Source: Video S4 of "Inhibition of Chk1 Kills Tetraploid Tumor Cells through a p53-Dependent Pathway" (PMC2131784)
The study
The authors work with human colon carcinoma cell lines (HCT116 and RKO), comparing diploid cells with tetraploid clones derived from them that carry twice the chromosome content. They remove or inhibit the cell cycle checkpoint kinase Chk1, by siRNA, mutant protein or drugs, and examine cell division and cell fate.

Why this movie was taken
It is one of a set of live recordings of tetraploid RKO cells transfected with a Chk1-specific siRNA, each following an example of a cell going through division. Monitoring was done 48 h after siRNA transfection. The cells stably express histone H2B fused to GFP (green), which marks chromosomes in live cells; cell outlines and cytoplasm are not labelled. Single panel, one green channel, 77 frames, 208 by 238 pixels. Cells were kept at 37°C in 5% CO2 and imaged at intervals on a laser-scanning confocal microscope. The frame interval and scale are not stated, and no clock or scale bar is visible in the frames supplied.

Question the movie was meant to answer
How do the chromosomes of a tetraploid cell lacking Chk1 behave through division, how long does it take, and what is the outcome?

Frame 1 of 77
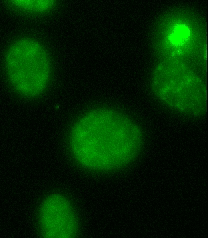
The tetraploid RKO cell at the centre is in interphase: its H2B-GFP chromatin fills a large, smooth-edged nucleus almost evenly, with no condensed chromosomes. H2B-GFP is built into nucleosomes, so it reports how chromatin is packed and where chromosomes go, while spindle, centrosomes and cell membrane stay unseen.

Normally, a cell that has copied its DNA condenses its chromosomes, attaches them to a bipolar spindle, and separates sisters only once the spindle checkpoint is satisfied. In other work, Chk1 delays mitotic entry when DNA is damaged or incompletely replicated, by restraining Cdc25 and so Cdk1, and it also supports the spindle checkpoint. A tetraploid cell must align twice the chromosomes, often with extra centrosomes. The experiment asks whether it can do so after Chk1 siRNA, though knockdown in this particular cell cannot be seen.

The other oval nuclei are also in interphase, and the central one is larger than those seen whole on the left, perhaps because it is near G2 or simply flatter. One neighbour's chromatin has collapsed into a small, intense mass with specks beside it, inside a faint halo; it is probably dying, though a mitotic plate is possible. The nucleus touching it has coarser, patchier chromatin, which alone does not establish prophase.

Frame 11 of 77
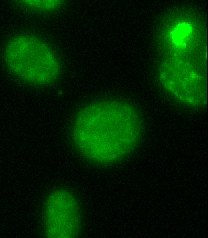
The tetraploid cell is still in interphase. Its H2B-GFP chromatin remains evenly spread inside a smooth nuclear border, with no threads or clumps that would mark prophase, so mitotic entry has not visibly begun. The nucleus looks marginally narrower and rounder, a change too small to read as the cell rounding up for division. If Chk1 is depleted here, its loss has not pushed this cell into mitosis yet, though its position in S or G2 cannot be judged from chromatin texture alone.

The left-hand neighbour's nucleus gradually turns its long axis, as nuclei commonly do when the cytoskeleton pulls on them in a living, moving cell. The collapsed chromatin mass changes outline but neither spreads nor splits into two sets. That fits a dying cell better than a normally progressing metaphase, although an arrested mitosis remains possible. The nucleus touching it is slowly condensing its chromatin: strands and rim grow more distinct, the signal rises by about a fifth and the part in view shrinks. Single chromosomes are not yet resolved, but this trend favours a slow prophase.

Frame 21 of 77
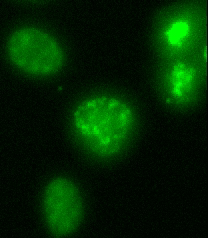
The tetraploid cell is now entering mitosis. Its chromatin stays nearly smooth until about frame 18, turns granular by frame 19, and by frame 21 has resolved into many clumps, several along the nuclear rim, in a slightly smaller nucleus. This is late prophase: probably Cdk1-cyclin B is driving condensin to compact the chromosomes, many still tethered to the envelope. The chromosomes still fill a rounded territory, so whether the envelope has begun to break down is unclear. If Chk1 is depleted, its loss does not prevent entry or condensation.

The neighbour with condensing chromatin completes its prophase: its threads thicken, gather abruptly into a compact mass by frame 16, then form an irregular band with a separate outlying speck, probably an uncongressed chromosome in prometaphase. A haze of H2B-GFP now surrounds it, as expected once the envelope opens. The intense mass above has a similar halo and remains unsplit, so a prolonged mitosis is more plausible than I allowed, though death is not excluded.

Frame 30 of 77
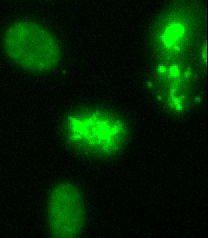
The tetraploid cell builds a metaphase plate quickly, then fails to keep it tidy. By frame 23 its chromosomes have left the rounded territory and the H2B-GFP haze has spread, so the envelope has probably opened; by frame 24 most form a tight bar, with a few stragglers outside. Spindle microtubules can therefore gather most of the doubled set. The plate then turns and, from frame 27 to 30, broadens into a ragged mass with projecting arms, without separating into two sets. Chromosomes may be losing stable attachment or sister cohesion, or extra spindle poles may be pulling them in several directions. A disordered anaphase onset or a tilted plate is also possible. Chk1 loss could contribute through weakened spindle-checkpoint signalling, but this remains a guess.

The prometaphase neighbour scatters its chromosomes rather than aligning them, ending as rounded clumps, a curved strand and outlying specks. This suggests failed or multipolar segregation, or early death. The intense mass above it remains unsplit.

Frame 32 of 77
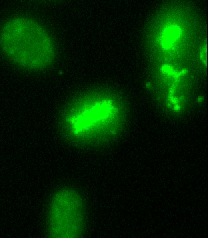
The tetraploid cell is in metaphase again, with most of its chromosomes held in one straight plate. The ragged mass tightens into a bar within a single frame, and by frame 32 the whole plate has swung about 30 degrees as a unit, presumably because the spindle turns with it. So quick a recovery corrects my earlier emphasis: irreversible cohesion loss or anaphase is unlikely, and frame 30 probably showed a tilted plate, or a brief loss of alignment. A straight bar also suggests mainly bipolar pulling. One faint speck stays off the plate, possibly an unaligned chromosome; in other cells, even one unattached kinetochore can delay anaphase through the spindle checkpoint. Whether that checkpoint is holding this cell cannot be told yet.

The scattered neighbour's clumps now join into a branched, roughly Y-shaped band, with specks still outside. Such a band is typical of a multipolar spindle, making that likelier than early death, although the poles are unseen. The intense mass above it remains unsplit.

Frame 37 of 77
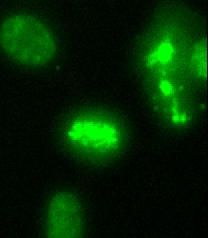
The tetraploid cell is still in metaphase, holding its plate without separating its chromosomes while the whole spindle appears to rock. The plate stays a tight bar through frame 35 as it steepens, then swings back past its earlier angle by frame 37. Dynein pulling astral microtubules at the cortex probably drives this, as in other mitotic cells. During the reverse swing, the plate broadens and grows ragged, with a dimmer lower margin. This repeats the frame 30 change, so a tilted plate seen partly face-on is the simplest reading; loosening alignment or the very start of anaphase remains possible. The stray speck becomes hard to find, but whether it joined the plate or left focus is unclear. The persistent plate suggests anaphase is being restrained, perhaps by residual checkpoint signalling.

The neighbour's branched band breaks into a rounded clump, a smaller fragment and a lower strand, consistent with multipolar segregation or fragmentation during death. The intense mass above extends a side lobe at frame 37 but does not divide into two clear sets.

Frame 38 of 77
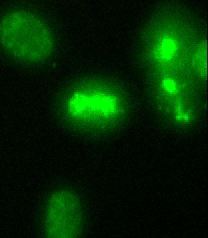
The tetraploid cell remains in metaphase, and its whole body has shifted since the last frame, carrying the spindle with it. The plate jumps by more than its own thickness, and the H2B-GFP haze that fills the opened cytoplasm moves along, while neighbouring nuclei shift far less. A spindle sliding inside a fixed cell would have left the haze behind. Rounded mitotic cells grip the substrate weakly, so a nudge or a retracting adhesion probably displaced it.

The ragged, dim margin from frame 37 has drawn back into a thicker bar with uneven ends and a small projection, but no gap between two sets. This argues against frame 37 being the start of anaphase and supports a tilted plate or brief loosening. Sister chromatids therefore still appear to be held together.

The neighbouring intense mass has lost its side lobe and looks rounder, so the lobe was not a separating chromosome set. The fragmented chromatin below it is largely unchanged.

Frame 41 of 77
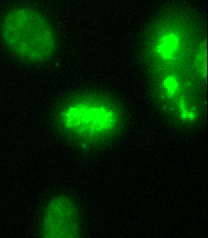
The tetraploid cell is still held in metaphase, its plate rocking and tilting but its sister chromosomes not parting. The plate tightens into a slanted bar at frame 39, bends at one end at frame 40, then turns back and broadens by frame 41 into a ragged mass with a dimmer lower margin. This is the third such cycle of tightening and broadening, which favours a disc-like plate tipping in and out of profile over the start of anaphase, though some chromosomes may be loosening. At frame 41 the haze shifts with the plate, so the whole cell has probably moved again.

A distinct speck now lies well off the plate, near the edge of the haze. It may be the stray seen at frame 32, which would mean that chromosome never congressed, and could be keeping residual checkpoint signalling active; a chromosome fragment is also possible.

The neighbours' intense mass and fragmented chromatin change little, with no orderly separation.

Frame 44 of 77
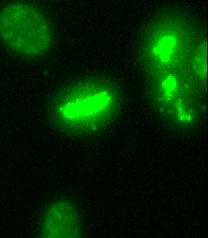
The tetraploid cell remains in metaphase, and its sister chromosomes still appear to be held together. The ragged mass of frame 41 narrows step by step into a tight, slanted bar by frame 44, with no gap opening along it. This recovery again supports a disc-like plate tilting into profile, though chromosomes re-congressing after brief loosening could look similar. The haze shifts with the plate, so the cell body is still moving.

A speck again lies off the plate, now within the haze, after being undetectable in frames 42 and 43. It is probably the same unaligned chromosome or fragment passing in and out of focus, so its earlier disappearance need not have meant congression. A second small protrusion at one plate end may be a loosely held chromosome. The plate has now lasted about 20 frames; even one chromosome without proper attachment could sustain residual checkpoint signalling, but kinetochores are unseen.

The neighbours' intense mass and fragmented chromatin change shape slightly, without dividing into orderly sets.

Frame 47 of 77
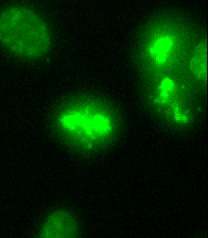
The tetraploid cell is still in metaphase, but its plate has become uneven, with two dense ends joined by a thinner middle. The plate kinks and notches at frame 45, broadens raggedly at frame 46, and by frame 47 has chromosome arms projecting to both sides.

The chromosomes have not spread overall: the whole mass is about as long and as wide as at frames 37 and 41, so its dense ends are not two sets moving apart. A ring-shaped plate seen tilted would look sparse in the middle, which makes another turn of the spindle the simplest reading. Extra poles could also be pulling, perhaps after surplus centrosomes that had been clustered moved apart. Weakening cohesion is a third possibility: in other human cells, prolonged metaphase arrest leads to partial loss of cohesion and chromosome scattering (PMC3149067). A plate seen tilted has recovered three times before, so re-tightening is likely.

The speck still lies apart from the main mass, so at least one chromosome or fragment remains off the plate. The neighbours' chromatin changes little.

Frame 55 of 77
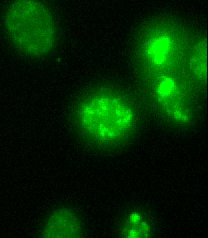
The tetraploid cell is still in mitosis, with its spindle probably tipped so that the metaphase plate is now seen nearly face-on. The chromosomes spread raggedly at frame 48 and re-form one tight bar by frames 49 and 50. They then thicken and open out until frame 55 shows a disc of separate clumps around a dimmer centre. That disc is about as wide as the bar was long, and it is dimmer, as expected if a thin rosette of chromosomes is viewed along the spindle axis. Real scattering, through cohesion fatigue or spindle failure, remains possible; a return to a bar would argue against it. The persistent haze gives no sign of nuclear reassembly.

Specks lie off both faces of the bar at frame 49, and one or more lie off it again at frame 54. Unaligned chromosomes near both poles would explain a checkpoint that stays on, though fragments are not excluded.

The fragmented neighbour's upper chromatin rounds into a compact clump while its lower strand dwindles, which now favours death. Another cell, entering the field below, carries several round chromatin balls typical of apoptosis.

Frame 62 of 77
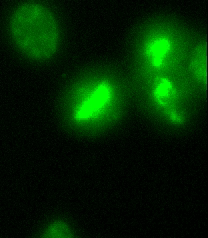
The tetraploid cell is still in metaphase, and its chromosomes have returned to one tight, straight plate, the result I said would argue against scattering. Before that, they pass through a broad slanted band at frame 56, rings with dim centres at frames 57 and 58, and ragged or lopsided masses at frames 59 to 61. A ring is what a metaphase plate can look like along the spindle axis, with chromosomes arranged around the central microtubules. The final bar is about as long as the disc was wide, so a tumbling but intact, mainly bipolar spindle is the simplest explanation; some transient loosening remains possible.

Sister sets have not parted some 38 frames after the plate first formed, so anaphase is still probably restrained. At most one faint speck lies off one face of the plate at frame 62, so any earlier strays may have joined it or left focus, and what sustains the delay is unclear.

The fragmented neighbour's upper clump becomes looser and more irregular, still without orderly segregation, while the intense mass above stays unsplit.

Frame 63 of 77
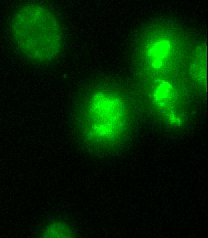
The tetraploid cell's chromosomes abruptly leave the tight plate, either because the spindle has tipped again or because anaphase is beginning in disorder. In one frame the bar becomes a broad, dimmer mass with two brighter groups joined by chromatin along both the middle and one side. The mass is about as long as the former bar, as expected if the same disc is now seen obliquely, and the haze has moved with it, so the whole cell has shifted and probably rolled. That makes tilting the simpler reading, as in frames 55 to 57.

Still, the two groups lie neither along the old plate nor squarely to either side of it, so segregation with lagging or bridging chromatin, or pulling by extra poles, cannot be excluded. Groups that move farther apart would indicate anaphase; another return to a bar would indicate continued metaphase.

The neighbours' intense mass and fragmented chromatin show no orderly separation.

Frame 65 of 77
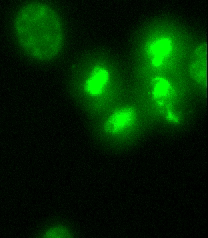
The tetraploid cell has gone through anaphase, parting its chromosomes into two sets about 40 frames after the plate first formed. By frame 64 two compact masses of similar size stand apart, lying roughly parallel and facing each other, as a bipolar spindle would leave them. The checkpoint was therefore satisfied or overridden: APC/C-Cdc20 presumably freed separase to cut cohesin. No bridge or lagging chromosome is visible between the sets, although equal size does not prove equal chromosome number. My preference for simple tilting at frame 63 now looks weaker, since that broad mass may have been anaphase onset seen obliquely.

By frame 65 the sets turn relative to each other but barely separate further, so the fast movement is over. The H2B-GFP haze forms two lobes, suggesting cytokinesis, though the membrane is unseen. The lower set dims unevenly, from tilt, focus or early decondensation. The faint speck beyond the upper set has lain beside the left-hand neighbour since the first frame, before this cell entered mitosis, so it is not a fragment lost in this anaphase.

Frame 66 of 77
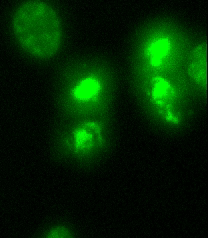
The two daughter chromosome sets now look different: the upper stays compact, while the lower appears as an irregular clump with a curved strand arching around one side and faint chromatin on the other. Daughters leaving mitosis together normally decondense at about the same time, so early decondensation of one set is a weak explanation. The lower set's total signal also falls by about a fifth in one frame, faster than H2B-GFP should be lost, so part of the set has probably left the focal plane. A telophase set can look like a ring when viewed along the spindle axis, so a turned set is the simplest reading. Disordered chromosomes or early chromatin breakdown remain possible, because the fragmented neighbour looks similar.

The sets move only slightly farther apart as the pair shifts and its axis swings by nearly 40 degrees, so the division axis is turning rather than anaphase resuming. Each set keeps its own H2B-GFP haze with a dimmer gap between them, which supports cleavage into two cell bodies, though neither membrane nor abscission can be seen.

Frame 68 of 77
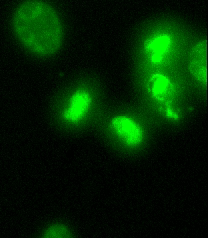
The two daughters again carry similar chromatin masses, so the tetraploid cell's division looks bipolar and fairly even. At frame 67 the upper set is a bright clump with a faint curved strand, much as the lower set looked one frame before, while the lower is a blurred, rounded patch. By frame 68 both are compact, smooth-edged ovals of nearly equal intensity. Dying chromatin would hardly recover this way, and both sets showing the arc in turn suggests telophase sets seen tilted or partly out of focus.

The pair's axis swings roughly 70 degrees by frame 67 as the sets come closer, then they move apart by frame 68 and no longer lie parallel. The steps are large enough that the two daughters could have changed places, so which is which is not certain. Each is probably turning and moving as its own body after cleavage. Each has its own haze with a dark gap between, strengthening the case for cytokinesis, though abscission is unseen. No bridge is visible. Smooth outlines hint at nuclear reassembly, but the chromatin is still condensed. The neighbours' abnormal chromatin barely changes.

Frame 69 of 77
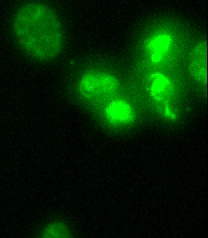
The two daughters draw much closer together, and their chromatin now looks different: the upper set is broad, dimmer and two-lobed with internal texture, while the lower stays compact and intense but rounder. The upper daughter may be decondensing its chromosomes into a lobed nucleus, as cells do once Cdk1 activity falls at mitotic exit. However, it changed in one frame and is only slightly longer than before, so a telophase disc turned face-on is at least as likely; the lower set looked irregular at frame 66 and then recovered. Persistent dimming and a smoother texture would favour decondensation.

The H2B-GFP haze now runs between the sets where a dark gap lay before, so my case for completed cytokinesis is less secure. Overlapping daughter bodies, or a furrow partly relaxing, could both produce this. The outlying speck stays close to the left-hand neighbour's nucleus, as it has since the movie began, so it probably belongs with that cell or is debris rather than a chromosome fragment of either daughter.

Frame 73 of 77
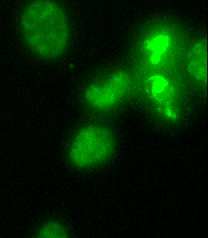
The two daughters are leaving mitosis and rebuilding interphase nuclei. The lower daughter's compact chromatin elongates at frame 70, then by frame 71 fills a much larger, dimmer, smooth-edged nucleus that rounds up by frame 73. Falling Cdk1 activity probably lets condensin-driven compaction reverse while a new envelope swells through nuclear import. The upper daughter also stays dim and becomes smooth, supporting decondensation over the simple tilt I favoured at frame 69.

The nuclei move apart, fastest up to frame 71, and the haze between them thins, so the daughters are probably separate, spreading cells, though abscission is unseen. No chromatin bridge joins them. The upper nucleus shifts between oval and bent, two-lobed forms and looks somewhat smaller, perhaps from orientation or uneven envelope assembly. Its total H2B-GFP signal is no lower than its sister's, which argues against a much smaller chromosome share, though glow from the abnormal neighbours adds to it. Those neighbours' chromatin barely changes.

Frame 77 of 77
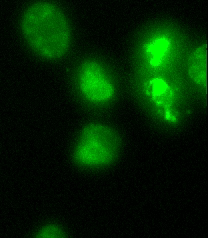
The tetraploid cell's division ends with two intact daughters, each with one decondensed, smooth-edged nucleus. The upper nucleus brightens on one side at frame 74, shows one dim and one bright lobe at frame 75, then evens out into an oval and a bean shape by frame 77. Such a quick reversal suggests a soft, folded nucleus turning in a moving cell, rather than chromatin condensing again. The lower nucleus also changes, from triangular to notched to rounded, as its cell probably settles and spreads. By frame 77 the two nuclei differ by only about 5% in area and carry similar total H2B-GFP, so the chromosomes were probably shared fairly evenly, although one optical plane cannot count them.

No chromatin bridge or micronucleus is visible in either daughter.

Overall, this cell met anaphase late, about 40 frames after forming its plate, yet divided in a bipolar way. If Chk1 was depleted here, its loss did not prevent mitotic delay or division. The movie ends only 13 frames after the sets parted, so the daughters' longer-term survival, like their exact chromosome content, remains unknown. The neighbours' abnormal chromatin still shows no recovery.

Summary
A dividing cell condenses its chromosomes, aligns them on a spindle, and parts sisters once the spindle checkpoint permits. H2B-GFP shows only the chromatin; spindle and checkpoint activity are inferred. The tetraploid RKO cell stayed in interphase until about frame 18, condensed its chromosomes over frames 19 to 21, probably opened its envelope by frame 23, and formed a plate by frame 24. It then held its chromosomes for about 40 frames, while the plate repeatedly broadened, opened into rings (frames 55, 57, 58) and returned to a bar (frames 32, 44, 50, 62), probably because an intact spindle was tumbling. Two similar sets stood apart by frame 64. Both daughters had decondensing, smooth nuclei by about frames 71 to 73, and by frame 77 these were nearly equal in size. Separate chromatin hazes suggest cytokinesis, but abscission is unseen. A neighbour condensed its chromatin slowly from before frame 11, scattered its chromosomes by frame 30, and never formed orderly daughters.

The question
The movie answers partly. This cell's chromosomes condensed and mostly aligned (frames 21 to 24), stayed together through a long, unsettled metaphase (frames 24 to 62), and segregated in an apparently bipolar way into two daughters (frames 64 to 77), without a visible lasting bridge or micronucleus. First granularity to anaphase took about 45 frames, and to decondensing nuclei about 52. Two normally dividing Chk1-siRNA tetraploid cells in Video S3 of the same study took only about 10 to 12 frames from plate to anaphase and 2 to 3 more to decondense. If the frame interval is the same, this cell's metaphase was about four times longer and its mitotic exit also slower; minutes cannot be given. Similar times from first condensation to plate in both movies make a similar interval likely. Alignment was therefore quick and the delay lay in metaphase. Chk1 loss in this cell is unverified and equal chromosome number is unproven. Later daughter survival is unseen: in Video S5 both daughters of another delayed Chk1-siRNA cell fragmented from about 18 frames after anaphase, later than the 13 frames followed here. One cell cannot give the typical outcome.

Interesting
1. The chromosomes alternated between bar, ragged mass and ring (frames 37, 47, 55 to 62). Tumbling of a bipolar spindle is likely, with moderate confidence, and a plate also tips face-on before normal anaphase in Video S3; transient extra poles or loosening remain possible. Three-dimensional imaging with labelled tubulin, centrosomes and kinetochores would distinguish them.

2. Specks lay off the plate at several times (frames 32, 41, 47, 54), on both faces at frame 49, and at most faintly at frame 62. They could be unaligned chromosomes sustaining checkpoint signalling; confidence is low, because fragments or debris would look similar. In other human cells, losing Chk1's phosphorylation of β-tubulin causes misalignment and a checkpoint-dependent anaphase delay (reviewed in PMC13405366), so Chk1 loss might itself cause such a delay. Labelled centromeres and Mad2, with Mps1 inhibition to see whether anaphase comes sooner, would test this.

3. Neighbouring cells fared differently: one formed a Y-shaped band (frame 32), then fragments, while another kept an intense, unsplit mass throughout. Multipolar mitosis followed by death is plausible for the first, and arrest or death for the second, both with low to moderate confidence. Centrosome and caspase reporters, plus Chk1 measurement in each cell, could test whether pole number or knockdown level determines fate.

